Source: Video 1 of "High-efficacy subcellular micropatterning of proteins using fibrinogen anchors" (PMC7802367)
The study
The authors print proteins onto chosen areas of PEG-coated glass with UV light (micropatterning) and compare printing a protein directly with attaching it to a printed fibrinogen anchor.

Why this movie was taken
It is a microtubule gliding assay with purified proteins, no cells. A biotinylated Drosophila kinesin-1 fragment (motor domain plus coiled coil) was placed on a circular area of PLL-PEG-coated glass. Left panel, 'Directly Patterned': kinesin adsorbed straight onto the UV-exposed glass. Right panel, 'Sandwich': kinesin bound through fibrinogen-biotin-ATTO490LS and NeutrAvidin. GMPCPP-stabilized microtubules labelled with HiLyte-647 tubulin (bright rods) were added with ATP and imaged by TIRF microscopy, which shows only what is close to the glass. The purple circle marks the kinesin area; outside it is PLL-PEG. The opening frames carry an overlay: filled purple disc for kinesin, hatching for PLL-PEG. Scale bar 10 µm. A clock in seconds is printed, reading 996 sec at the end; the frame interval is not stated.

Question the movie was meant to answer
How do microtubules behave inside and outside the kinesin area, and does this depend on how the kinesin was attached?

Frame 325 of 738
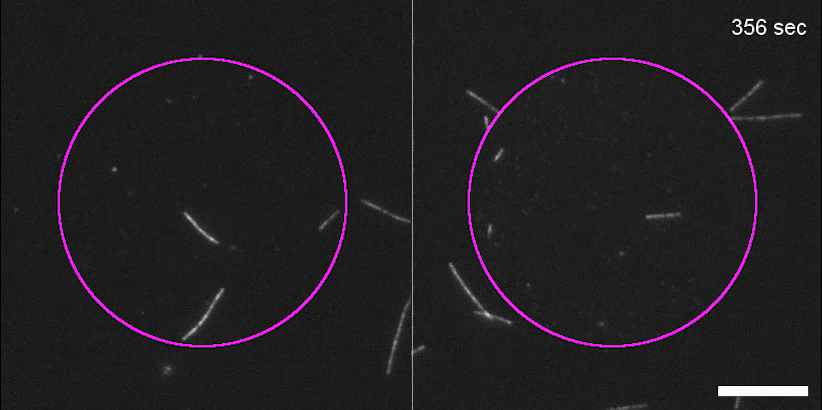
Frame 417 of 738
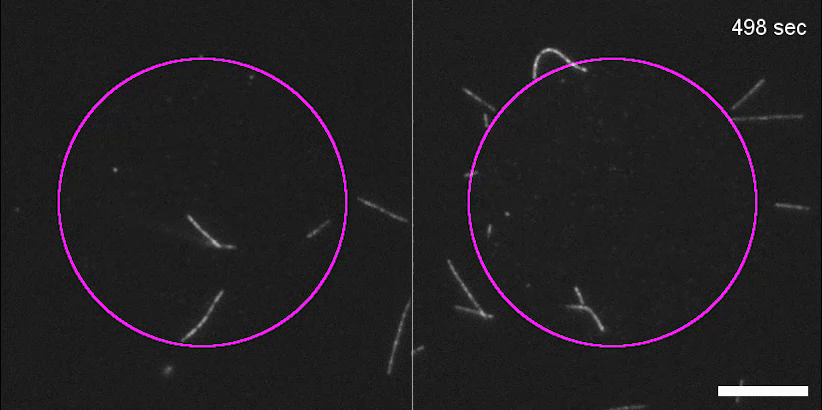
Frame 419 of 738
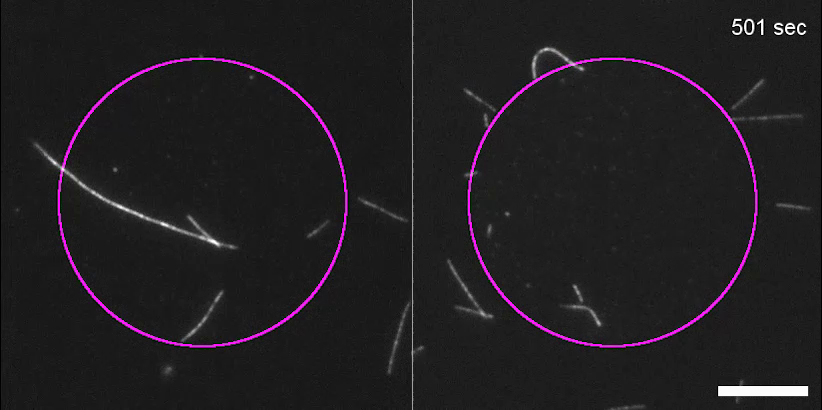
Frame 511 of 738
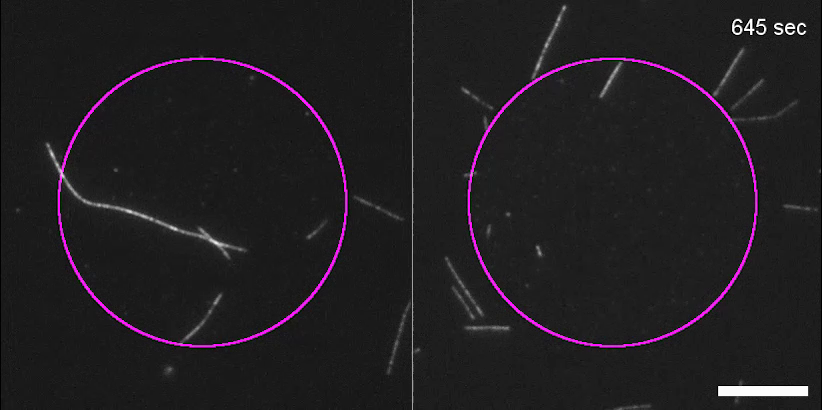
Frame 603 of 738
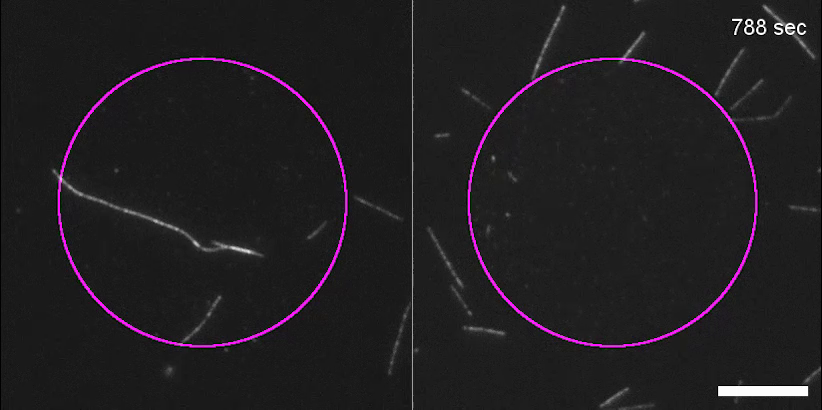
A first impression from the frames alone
Released buckled microtubule straightens over tens of seconds instead of springing back at once. Seen: the arched filament lets go of the kinesin at about 510-514 s and swings outward, yet it is still a clear arc at 536 s (frame 442) and is straight only by about 570 s (frame 463). Established: a stiff filament of this length, held at one end in water, should relax in well under a second. Inference: the slow phase needs extra drag over PLL-PEG (crowding agent, weak serial contacts), or slow recovery of a lattice damaged by bending. The earlier notes mentioned lasting contacts but did not treat the relaxation time as a probe of the PLL-PEG surface. The same drag could explain why filaments outside the circle stay in the TIRF layer without being rigidly stuck.

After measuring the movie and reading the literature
Bent microtubule stays stuck, then snaps straight
In one event, the freed end of a buckled microtubule sprang off the motor-coated area within about 4 seconds, the filament stayed bowed at a nearly constant shape for about 40 seconds, and then it straightened within about 7 seconds, which suggests that it was being held rather than relaxing slowly.

In the Sandwich panel a microtubule gliding along the upper rim sticks by its leading end at the edge of the kinesin area while its rear keeps being pushed, so it buckles outward over PLL-PEG. The first reader saw that after the rear let go the filament was still curved at 536 s and straight by 570 s, and read this as slow relaxation through extra drag or lattice damage.

Limits first: this is one filament, timed to 3-4 s, and the contacts proposed below are not visible. Full-rate frames and a buffer without methylcellulose were not available. Of five long filaments seen leaving the circle in the frames checked, one left bowed and four left straight.

The time course is hold, then release. Between 510 and 514 s the freed rear swings out by several micrometres. The filament then stays bowed by about 1.06 um in 14 of 14 frames over 40 s, with the base angle at 93-94 degrees. There is a weak decline, about 0.2% per second at 2.3 standard errors, but carried forward it predicts a bow of 9 px at 561 s where 1.35 px was seen. A fitted sigmoid puts the straightening at about 558 s with a width of 5 s and fits far better than an exponential (RSS 3.2 against 139, one parameter more). At 557 s only the rim side has straightened, and at 561 s the tip side has too; that order rests on one frame.

Drag alone should give a steady approach to straightness and a wandering free end. The tip instead varies by 0.11 px in the hold, against 0.70 px near the tip once straight and 1.14 px for the tail of another filament over PLL-PEG measured the same way in the same frames. My estimated relaxation time is below about 3 s even at ten times water viscosity (stiffness and wall distance assumed). The best explanation is that the filament was held near the rim and near its tip until those holds gave way. That is inferred. The wandering neighbour and the four straight exits show that sticking is not uniform. The reader's own alternative, weak contacts, survives; drag and lattice recovery do not fit.

The paper ascribes immobile microtubules outside the pattern to non-specific surface interactions and does not describe this event. Pinning, buckling, detachment and straightening are described in PMC9719553, and held bends that relax on unpinning in PMC4790857. What is left as new is one instance beside a kinesin pattern, of low interest.

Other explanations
1. Viscous drag from 0.1% methylcellulose over PLL-PEG explains the 40 s. For: methylcellulose is in the buffer; weak decline in the hold. Against: that decline has a time constant near 490 s and cannot give straightening in 3-7 s; quick movement before and after; ends quieter than a free end. About 3%.
2. Slow recovery of a bending-damaged lattice. For: kinesin buckling can damage lattices (PMC13159159 abstract). Against: near-constant bow, then quick straightening, no lasting kink at the bend. About 3%. Another filament, at the upper right, does become kinked and stays so; whether by damage or by sticking is untested.
3. Weak adhesion spread along the filament instead of a few contacts. For: also holds a shape. Against: the middle hops while the ends stay. About 20%, as a variant within the held explanation.
4. Movie artefact (repeated frames, compression). Against: frames differ and other objects move. About 1%.

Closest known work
Nearest, opened (passages): PMC9719553, kinesin-1 gliding with pinned leading tips. Same: a pinned filament buckles, detaches from the motors and straightens ("fishtailing"). Differs: uniform motor surface, taxol microtubules, subject is breaking; no hold on PEG in the passages read.
PMC4790857, opened (passages): in cells, bends held at transient pinning points keep their shape for a time and relax on unpinning; pinning usually under 1 min. Differs: dynein, cells.
PMC13159159, opened by keyword (only Methods passages returned): kinesin buckling and lattice damage.
PMC12056559, abstract only: simulated pinned filaments on a motor patch.
PMC7802367: the source.
Left as new: only that one such hold happened over PLL-PEG beside a kinesin pattern, for about 40 s. No new principle.

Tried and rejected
First trace clipped the filament top at y=20; redone. The strongly peaked curvature in a check came from the pixel-path trace; the row-centroid trace gave a broad bend, 0.1-0.24 per um. The 0.7 px late-versus-early shift of the middle looked like drift; cross-sections show mainly back-and-forth hopping, but a weak decline remains. Part of the bow/chord toggling in a check is an integer-row effect. The step levels in a check were chosen after looking; replaced by a fitted sigmoid. The upper-left control was too noisy as a position reference, and the upper-right x=740 reading (SD 8.4 px) is a tracking failure, not motion. I withdraw "nothing decays".

